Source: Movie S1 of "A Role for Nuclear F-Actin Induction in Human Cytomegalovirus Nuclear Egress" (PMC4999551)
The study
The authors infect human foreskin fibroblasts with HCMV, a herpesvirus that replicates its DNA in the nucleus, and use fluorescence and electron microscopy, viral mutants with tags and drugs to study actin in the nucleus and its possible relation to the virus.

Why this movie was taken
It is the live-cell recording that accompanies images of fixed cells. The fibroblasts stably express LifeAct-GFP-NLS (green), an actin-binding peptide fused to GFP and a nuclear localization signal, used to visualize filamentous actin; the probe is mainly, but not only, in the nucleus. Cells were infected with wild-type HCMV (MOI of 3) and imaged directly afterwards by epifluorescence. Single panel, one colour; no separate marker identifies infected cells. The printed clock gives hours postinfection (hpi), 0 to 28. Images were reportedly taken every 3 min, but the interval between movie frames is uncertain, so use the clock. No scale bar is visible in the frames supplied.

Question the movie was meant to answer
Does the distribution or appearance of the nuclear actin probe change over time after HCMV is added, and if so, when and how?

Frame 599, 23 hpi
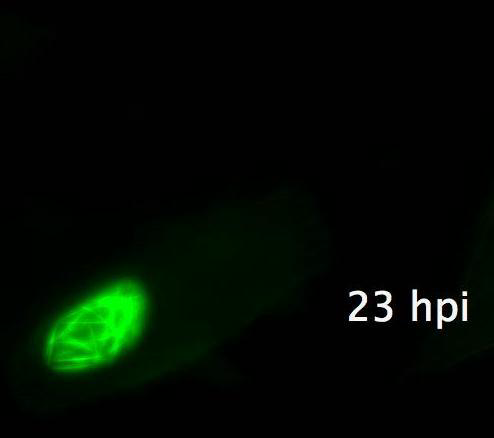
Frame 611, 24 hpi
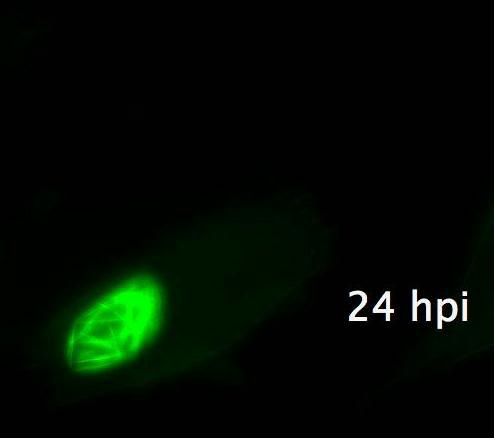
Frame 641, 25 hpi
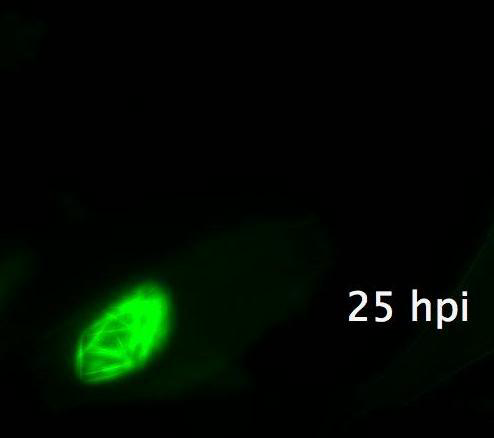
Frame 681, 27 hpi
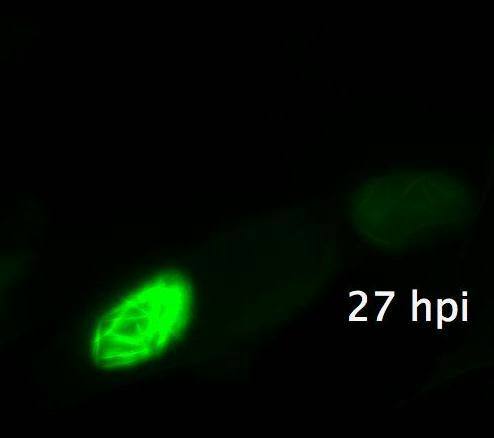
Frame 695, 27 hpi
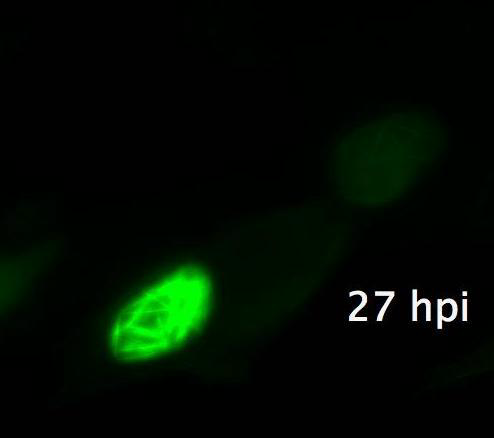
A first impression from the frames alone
Probe concentrates in the nuclear half facing the main cytoplasm, hours before assembly-compartment polarity is expected. Seen: by about 22 hpi one half is almost continuously bright while the other keeps separate bundles and a dim domain. The difference lasts to 28 hpi while the nucleus shifts and turns. The bright half faces the broad cytoplasm, because the nucleus sits near the other end of the cell. Known: late in HCMV infection the assembly compartment imposes nuclear polarity through the envelope, involving nuclear actin. Inference: actin may already be polarized, or cytoplasmic pulling may favour polymer on that side. A wedge-shaped nucleus is a serious alternative: a milder asymmetry at 15-18 hpi weakened when the nucleus spread at 19-20 hpi, and the display saturates later.

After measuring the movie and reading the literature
Lopsided nuclear actin glow probably reflects nuclear thickness
In the one virus-infected cell filmed, the half of the nucleus facing the main cell body glows more brightly, but the imbalance jumped once, when the nucleus slid into a thin part of the cell, so it more likely reports a thicker half than actin gathering on one side, although nuclear thickness was never measured.

What cannot be settled comes first: nuclear height was not recorded, there is no second fluorophore for volume, and this is one cell. The explanation below is inferred.

Human cytomegalovirus induces actin filaments in the fibroblast nucleus. The first reader noticed that late in this recording the nuclear half facing most of the cytoplasm is brighter, and asked whether nuclear actin is polarized early.

The difference is real: that half is brighter in 93 of 93 frames after frame 531, by about 1.26-fold at the end. But it is present from about 7 hpi, peaks at 1.41 near 18 hpi, and its later 'continuous' look is partly clipping; 64% of the core of that half is at or near the display ceiling by frame 703. In unclipped frames the bright half rarely has more fine bundle signal (4 of 34 frames); the excess is smooth glow.

The 18 hpi jump is informative, though it is a single event. The cell extends a thin process and the nucleus slides into it. Dimming sweeps in from the leading end: 13 of 13 positions reach half-dimming within 13 pixels of the same image column while the nucleus travels 47. Summed signal is unchanged over the steepest step; the leading half loses 6%, the other gains 5%, and then the outline widens. The trailing edge is blurrier in 34 of 34 frames that follow. Inference: the leading part flattened while the trailing half stayed tall, and epifluorescence sums light through depth. Similar gradients occur with diffuse probe, in the same nucleus early (1.1-1.4) and in one neighbour (up to 1.21), so polarized filaments are not needed.

Several measurements go against this reading. Only 1 of 11 movement bouts raised the ratio. Between 7 and 18 hpi the brighter half was mostly not the blurrier one. At the end the ratio no longer follows nuclear area. And from frames 523-531 to 625-635 dim-pixel signal times area rose 28% in the bright half against 17% in the other. Some genuine one-sided accumulation after 21 hpi may therefore add to thickness; clipping and shape change prevent a test. I put thickness as the main cause at about 70%.

The paper reports induction and bundling, not this asymmetry (Figs 1-4). The other movie is one fixed nucleus without orientation. Assembly-compartment-driven nuclear polarity is known from Procter and colleagues, read here only through a commentary; polarized nuclear actin is reviewed for alphaherpesvirus-infected neurons. Nothing new is established here.

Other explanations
1) Truly polarized nuclear actin or cytoplasmic pulling as the main late cause: about 20%. For: greater late rise in R than L; 89 of 93 late frames oriented to the cytoplasm. Against: smooth component only; similar gradients with diffuse probe; the 18 hpi jump went with movement; n = 1, little independent change of orientation, no centrosome or Golgi marker. It may add to thickness.
2) Display clipping alone: about 3%. Refuted as sole cause by the ratio 1.41 at 463-475, but it makes the 'solid' look after frame 541.
3) Illumination fixed in the field: about 2%. For: the dimming line is nearly lab-fixed in frames 461-469. Against: area changes with it, and the boundary later travels with the nucleus.
4) Compartment or nucleolus excluding probe from L: about 5%. For: a dim domain persists in L. Against: L dims as a front over its whole length.

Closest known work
Nearest opened: PMC8546703, a commentary on Procter 2018 and 2020: the HCMV assembly compartment organizes microtubules, rotates the nucleus via LINC/dynein and polarizes its contents. Same: cytoplasm-directed nuclear polarity. Differs: no nuclear actin gradient or early time mentioned. The originals, PMC5896778 and PMC7644666, are not in the open collection, so their actin data are unchecked. What is left as new: only an untested possibility that probe accumulates more on one side after 21 hpi.
PMC4999551 (source, opened): same movie, no polarity measured.
PMC8745530 (opened): review; nuclear F-actin in PRV- or HSV-1-infected neurons was polarized and reflected cell polarity. Other viruses and cell type.
PMC7195445 (opened): front-rear polarity of emerin and other nuclear proteins in uninfected cells; no nuclear actin gradient in the passages read.
PMC7463699 (opened): mass and nucleus redistribute in polarizing uninfected fibroblasts, phase imaging.
PMC11368818 (abstract only): widefield images are blurred projections of 3D information; microbes.

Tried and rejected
Clipping as sole cause: rejected. More bundle signal on the bright side: not supported, 4 of 34 frames. A general link between nuclear movement and asymmetry: rejected, 1 of 11 bouts; the Spearman 0.77 with speed over frames 411-511 reflects that single event. Area as general driver: 0.16 over 181-525, 0.83 over 531-635, -0.05 after 595. Fixed illumination line: fits frames 461-469 only. Permanent cytoplasm-facing gradient: rejected; direction -104 deg early, -42 deg at 7-16 hpi, about +30 deg late, and within 45 deg of the cytoplasm in only 40 of 141 frames at 181-461. Cytoplasm directions before frame 181 and at 463-511 are unreliable (cells filling the field, neighbour nucleus).

